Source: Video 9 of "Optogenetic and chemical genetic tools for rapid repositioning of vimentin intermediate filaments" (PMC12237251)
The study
The authors couple vimentin to microtubule motors in cultured mammalian cells, using a drug or blue light, and examine what this does to other cytoskeletal networks, organelles and cell stiffness.

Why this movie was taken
It is part of the tests on organelles. A live U2OS cell expresses vimentin tagged with mCherry and SspB (cyan), the lysosome marker LAMP1-Halo (yellow), and a minus end-directed kinesin-14 motor fused to iLID and GFP (not displayed). Blue light makes iLID bind SspB, recruiting the motor to vimentin. The whole cell receives 500 ms of blue light every 4 s; the blue dot at top right marks the pulsing period and is present in both the first and last frames. Spinning disc confocal. The clock (mm:ss) runs from 00:00 to 20:00 over 61 frames, about 20 s apart if evenly spaced. The inset at lower right appears to enlarge the white boxed region. Scale bars 10 µm (main) and 4 µm (inset).

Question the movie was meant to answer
Does recruiting this motor to vimentin affect the distribution of lysosomes, and if so how and when?

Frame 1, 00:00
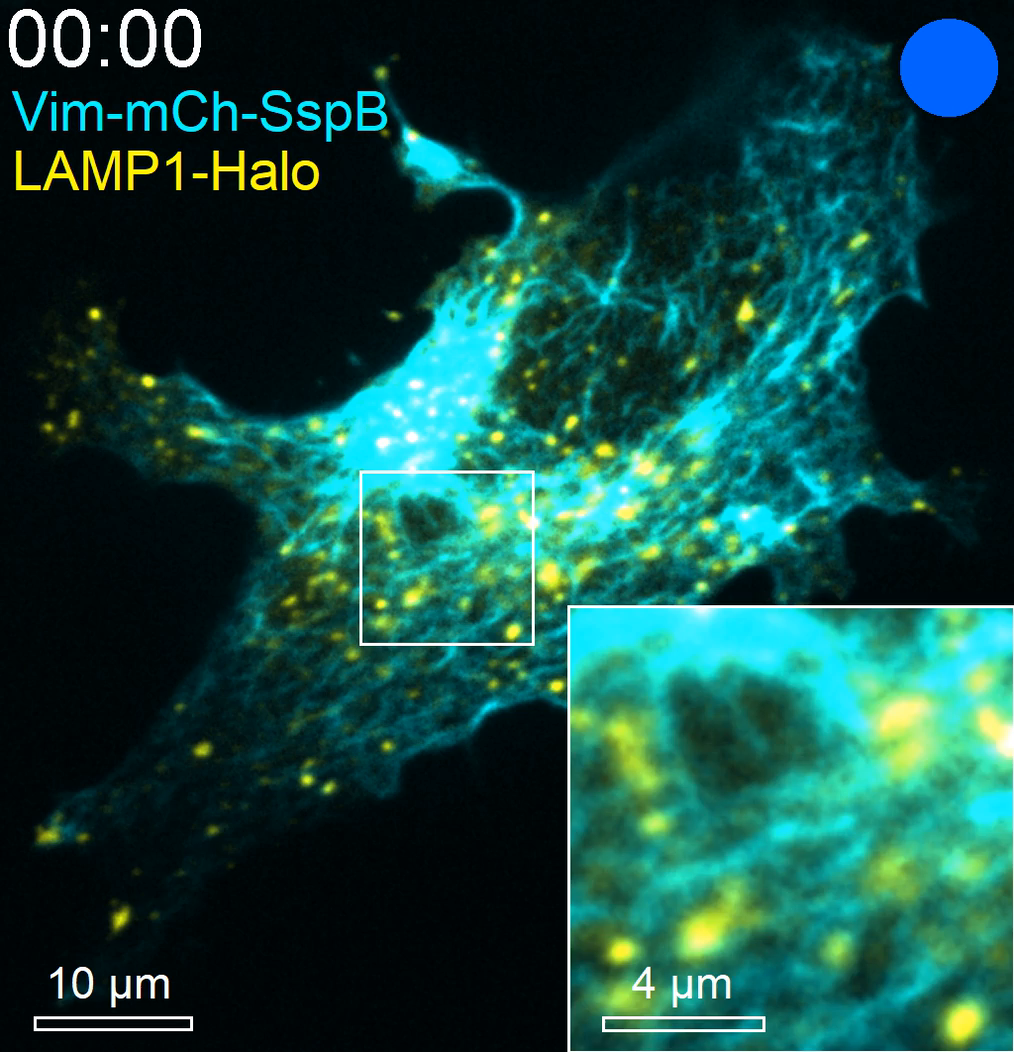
This U2OS cell holds two systems that share microtubule tracks: a vimentin network and a population of LAMP1-marked lysosomes. From other work, kinesin-1 helps spread vimentin outward, while lysosomes shuttle both ways on kinesins and dynein and can be hindered or held by the filament mesh. Light-activated iLID binds SspB within seconds and releases over tens of seconds in the dark, so a pulse every 4 s should keep kinesin-14 on vimentin. Many motors on one filament should together haul it toward microtubule minus ends, usually concentrated near the nucleus. If lysosomes are tethered to or caged by vimentin they should follow; if not, they should stay dispersed.

At this moment the network is still extended. Vimentin filaments reach into most protrusions and thin out toward the edges, with a few crossing the filament-poor nuclear area. A very dense vimentin mass already sits beside the nucleus, possibly around the centrosome, and encloses several lysosomes. Other lysosomes are scattered through the cytoplasm, with many below the nucleus and some at protrusion tips where vimentin is sparse. Pulsing is already marked, so this is the start of recruitment, not a proven dark baseline, and the mass could be natural or reflect earlier motor binding.

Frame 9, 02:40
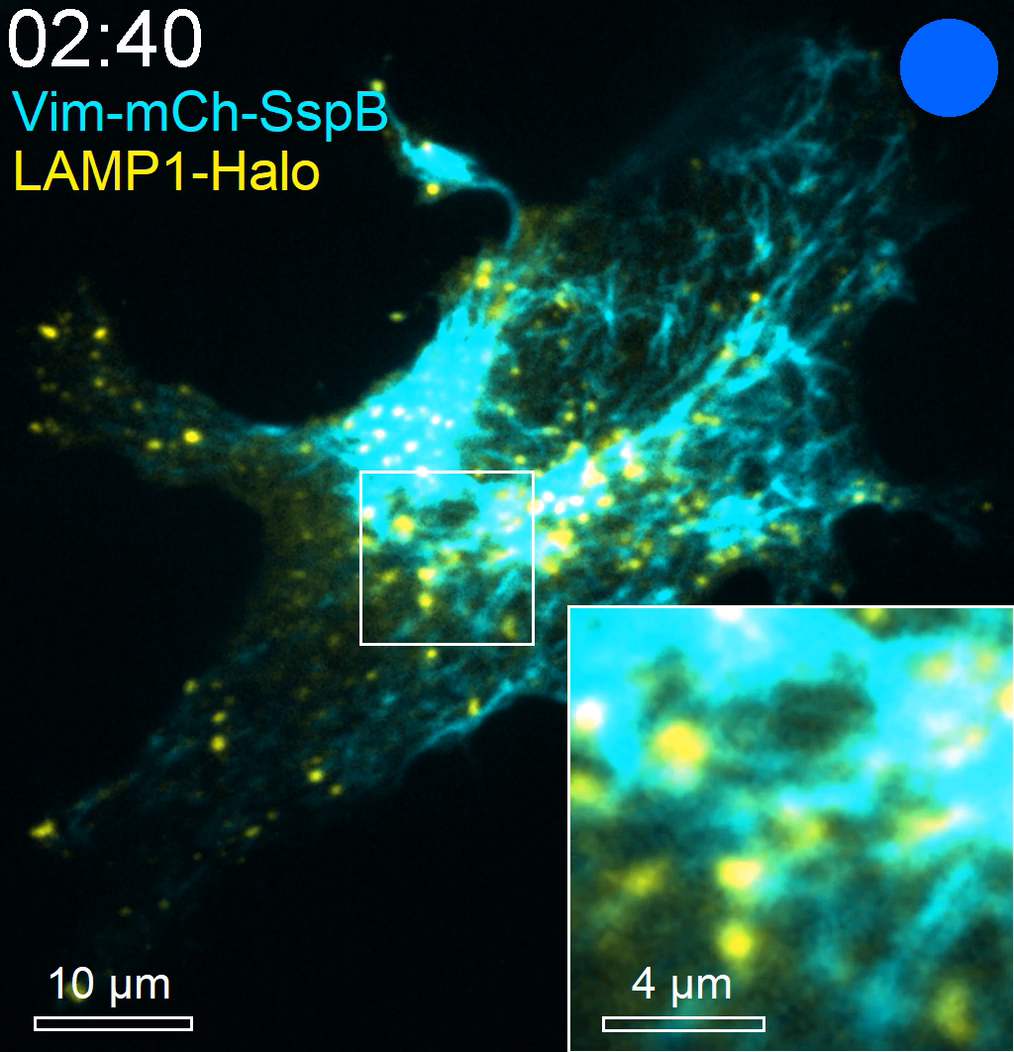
Kinesin-14 is now probably hauling the vimentin network inward. Little moves in the first minute; then filaments start moving abruptly between 01:00 and 01:20, gathering into a thicker band below the nucleus, and by 02:20–02:40 the cytoplasm left of and below the dense mass has lost most of its filaments. That mass spreads downward and joins the band, squeezing the filament-poor gap beside it into a slit. Toward the upper right, the mesh opens into coarser bundles. The quiet minute is not safely a biological delay: in another movie of this study with a stated dark period, the same motor moves vimentin within about 10–20 s of light. Pulsing may really have begun near 01:00 despite the marker, or this cell may respond more slowly.

Faint LAMP1 signal still fills the cleared cytoplasm, so vimentin has withdrawn without the cell edge collapsing there. Lysosomes respond unevenly: several near the band become embedded, raising the share of LAMP1 signal in dense vimentin from about a quarter to about a third, and few bright ones remain in the cleared zone, whereas those at the left and lower-left tips stay out. This suggests that lysosomes within dense mesh are swept along or caged, while those where vimentin is sparse escape. Their own dynein-driven transport could also contribute.

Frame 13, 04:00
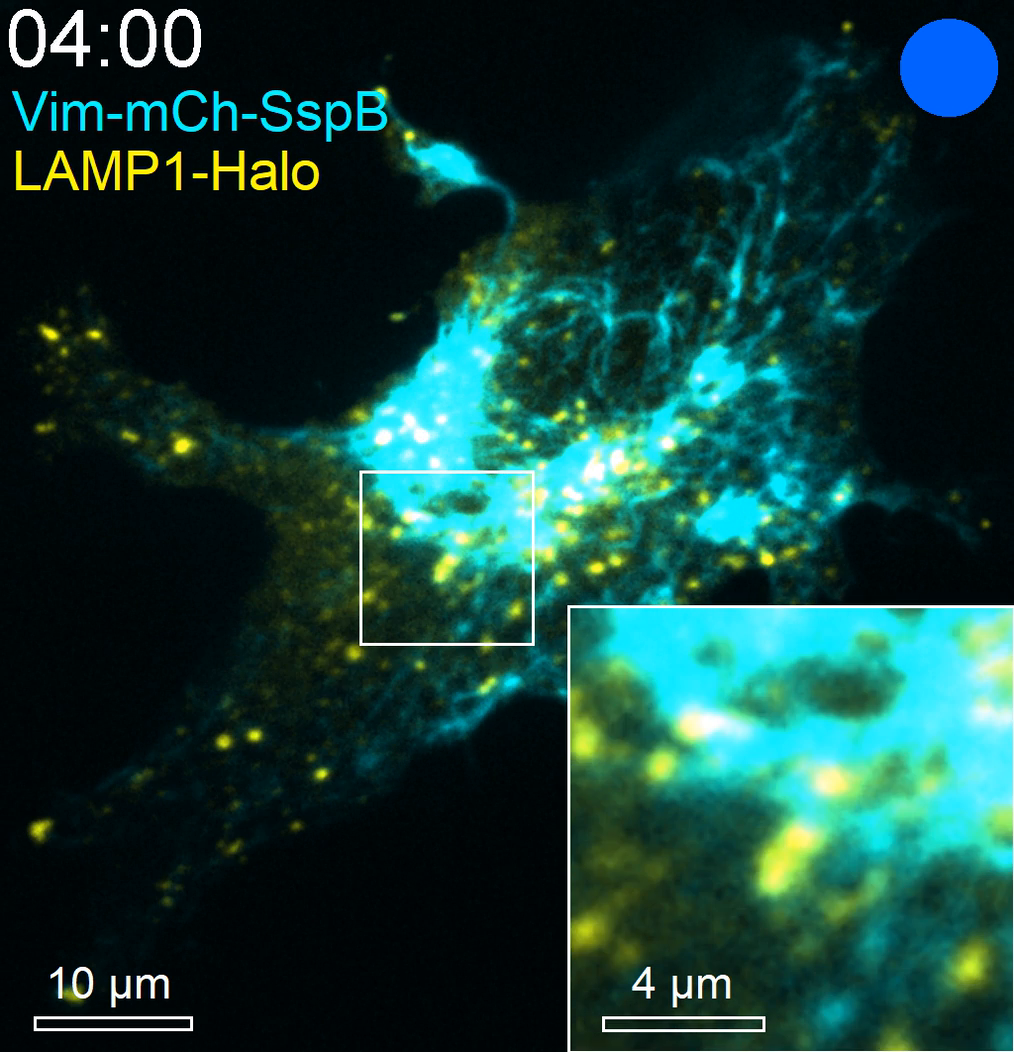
Kinesin-14 is probably still drawing vimentin together, but the network now collects in several local aggregates rather than one perinuclear mass. To the right of the nucleus, the outer end of the band retracts and rounds into a compact clump, while a second clump toward the right edge becomes denser. The upper-right mesh thins into sparse, thick bundles. Local entanglement or noncentrosomal microtubule minus ends could explain these separate collection sites.

Lysosomes do not simply follow the filaments. Below the main mass, two come together by about 03:20 and stay paired just outside its edge as the vimentin around them thins; whether they fused cannot be told. Others line the lower margin of the right-hand clump, and those at the left and lower-left tips stay dispersed. Some remain inside dense vimentin, so my earlier picture of sweeping or caging needs tempering: dense mesh seems to retain some lysosomes while leaving others at its margins, still free to move.

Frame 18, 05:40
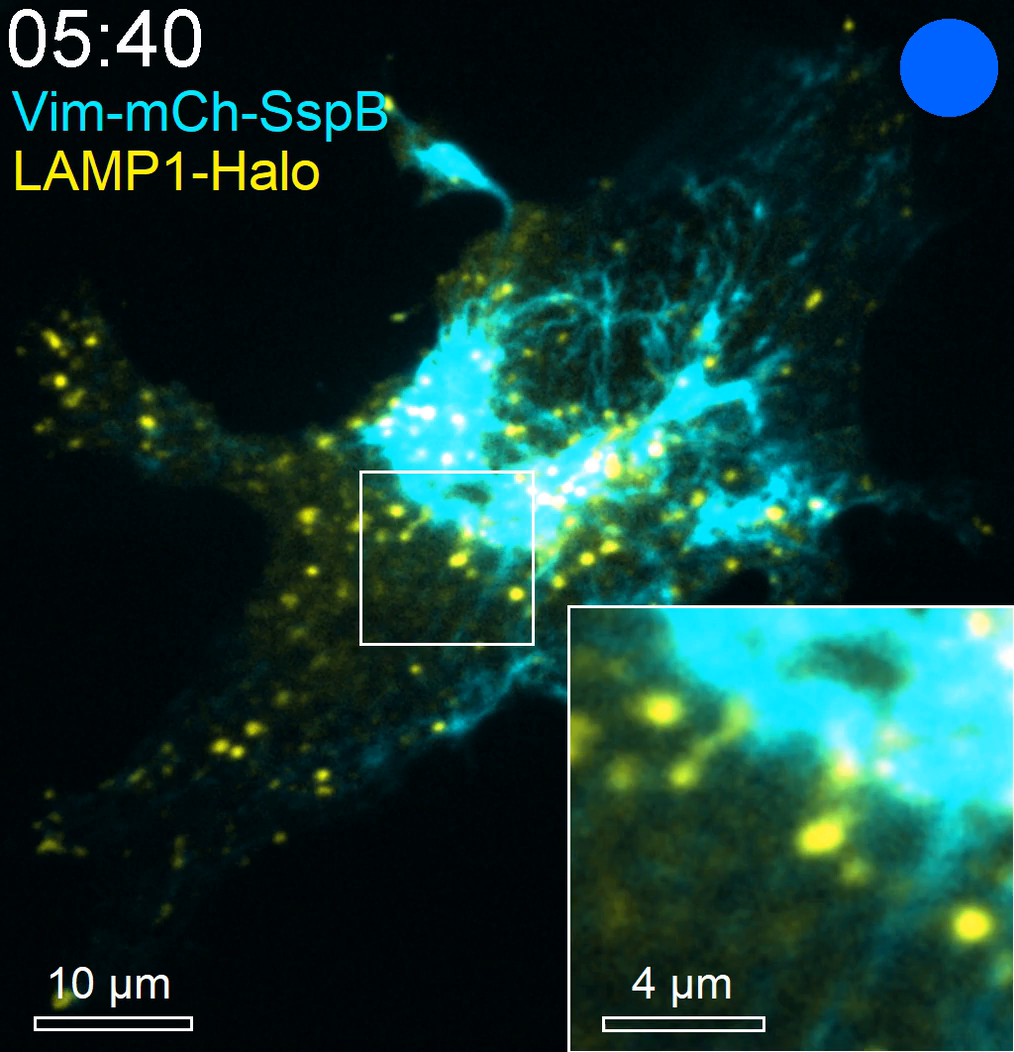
Vimentin and lysosomes are now separating more clearly: kinesin-14 probably keeps hauling filaments inward, while many lysosomes stay outside or spread out. The upper-right protrusion goes on losing filaments steadily, as it has since the collapse began: a little under half of its vimentin signal was left at 04:00 and about a fifth is left now. The outer end of the perinuclear band thickens into branched bundles. The right-edge clump becomes more irregular as neighbouring filaments gather around it, so collection there is still local.

As the main mass withdraws on its lower-left side, it leaves lysosomes in vimentin-poor cytoplasm. From about 05:00 several bright ones populate the zone that looked nearly empty at 02:40, suggesting that they are free to move along microtubules, though some may have come from another focal plane. The pair below the mass becomes one rounded body trailing LAMP1 signal to the vimentin edge, perhaps a membrane tubule or a string of small lysosomes still tethered there; fusion remains unproven. Many lysosomes stay inside the dense mesh, so retention is partial.

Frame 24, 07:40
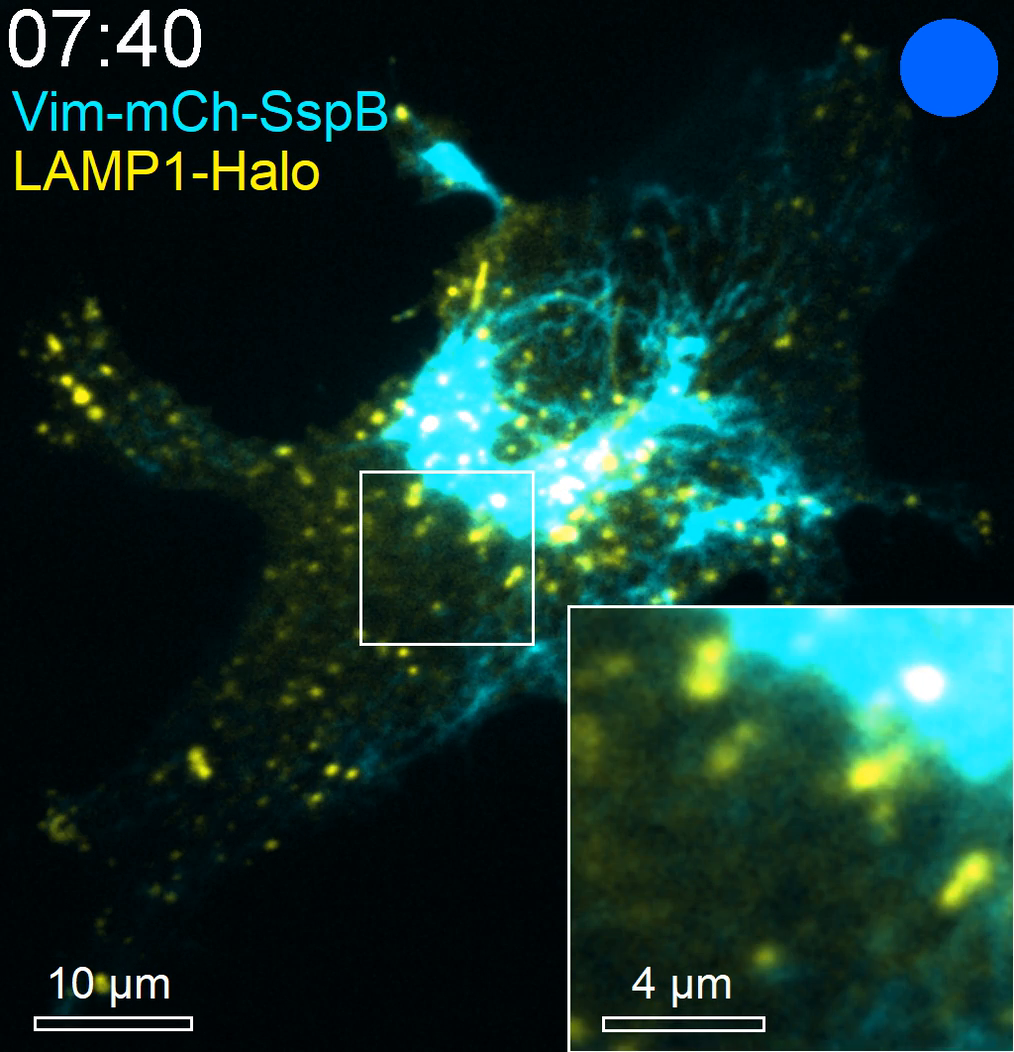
Kinesin-14 is probably still compacting vimentin, but more slowly: the main mass tightens rather than sweeping across new cytoplasm. Its residual slit shrinks and closes by about 07:20, fully merging mass and band. The right-edge clump draws out into a bar-like aggregate but stays separate, and thin filaments still fan out above the nucleus.

Lysosomes at the vimentin border show partial coupling. The LAMP1 body below the mass shifts inward with the retreating edge, breaking into a string of puncta around 06:40 and regathering against vimentin by 07:00. A cluster or deforming compartment therefore fits better than the stable single body I suggested earlier. Local tethering could explain this, though dynein could also carry it inward. Inside the mass, a LAMP1 spot brightens from 06:40, perhaps through crowding or a focus change.

Elsewhere, many small lysosomes occupy the lower-left cytoplasm and the protrusion tips remain populated, so vimentin collapse has not forced the whole population inward.

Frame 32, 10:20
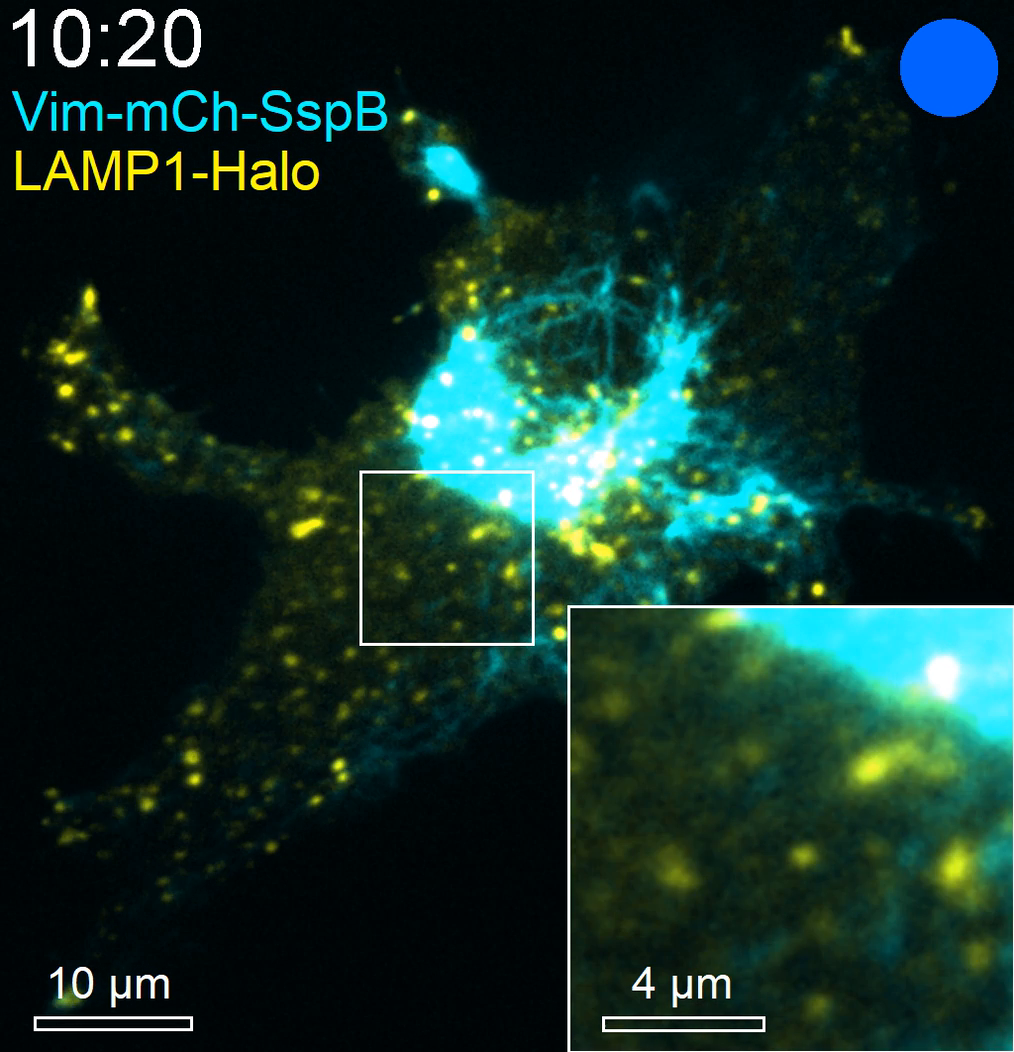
Kinesin-14 is probably still tightening the vimentin network, now mostly by reeling in outlying filaments. The fan above and to the right of the nucleus largely disappears, the ragged outer branches of the right arm draw in, and the main mass becomes a smoother cup. Fine filaments still cross the filament-poor area that the cup holds, and the right-edge aggregate remains separate, so some vimentin still resists or lacks a path inward. Beyond the right arm, clearing vimentin exposes a smooth oval of weak LAMP1 signal, about 7 by 11 µm with few lysosomes. It may be the nucleus or part of it, so the cup may lie beside the nucleus as much as around it.

Lysosomes at the border now look less tethered than I suggested. The LAMP1 body stretches toward the vimentin edge at 08:00 and leaves a small punctum behind by 08:40; the edge then withdraws, opening a gap while the body stays nearly in place. A neighbouring lysosome beside the border at 07:40 is more than 1 µm farther from it by 09:00. In contrast, a bright one inside the mass stays embedded, consistent with caging.

Lysosomes remain scattered through the lower-left cytoplasm, and bright LAMP1 signal in the left protrusion nearly doubles from 05:40, gathering toward its tip. Vimentin compaction therefore continues without a matching collapse of the lysosome population.

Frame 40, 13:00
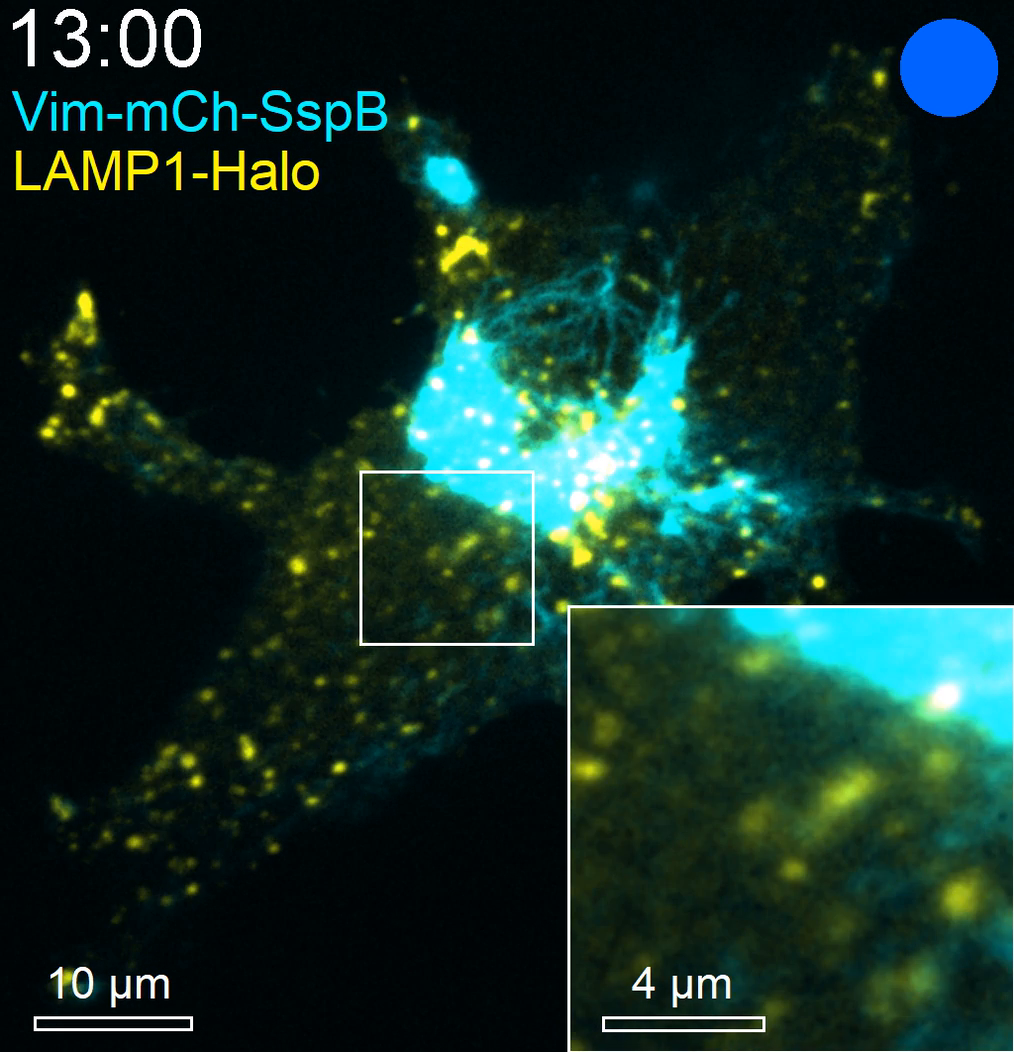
Vimentin collapse is nearing a plateau, probably because kinesin-14 has already gathered most filaments it can move. The main mass barely shifts its lower-left border, while remodelling continues to the right: the perinuclear arm tightens and the separate right-edge aggregate thins and shortens toward the nucleus. Filaments over the nucleus and the clump in the upper-left protrusion persist, so some vimentin remains anchored or cut off.

Lysosomes keep rearranging beside this nearly stationary vimentin. The LAMP1 body below the mass splits and fades by 11:20, and an elongated body is distinct there again by 12:40, supporting a changing cluster or tubule, although focus could contribute. A bright lysosome appears farther out at 11:40 and shifts outward by 12:00, consistent with transport independent of the filaments. Between the upper-left clump and main mass, lysosomes form a short string, then an irregular cluster by 13:00, perhaps through local crowding. Others remain at distant tips, and the bright one inside the mass is still held, now nearer its margin.

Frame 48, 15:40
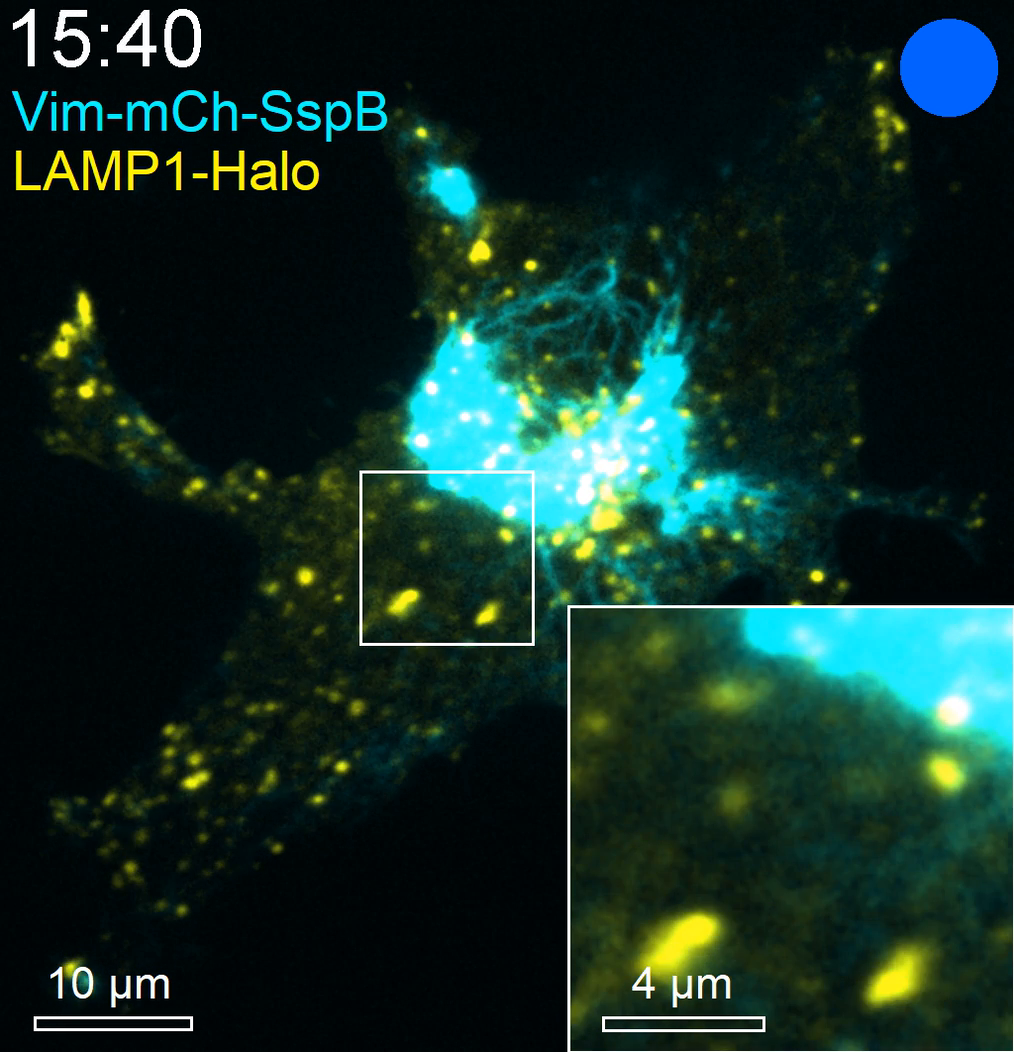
Vimentin has reached its plateau, while lysosomes keep moving independently. The main mass holds almost the same outline and the right-hand aggregate draws in only slightly, so kinesin-14 is probably now pulling against a compacted, jammed network. Filaments over the nucleus persist.

The elongated LAMP1 body below the mass moves about 5 µm away from where it lay near the vimentin edge. More than half of this run is over by 13:40, when the body is compact and bright; it lengthens again at 14:00, slows around 14:20–14:40, then moves farther out by 15:20. Because it travels against the direction of vimentin collapse, a plus-end kinesin such as kinesin-1 probably carries it along microtubules that remain usable. Its abrupt brightening could be clustering, a focus change or the arrival of another lysosome. A second elongated body gathers nearby by 15:20 where separate puncta lay at 14:40, though fusion cannot be shown.

The cluster near the upper-left clump disperses, leaving one compact body, so any crowding there was temporary. Lysosomes still occupy distant protrusions, and the neck of the left protrusion narrows from about 4.5 to 3.5 µm around them. The bright lysosome at the mass's margin stays embedded, leaving retention local.

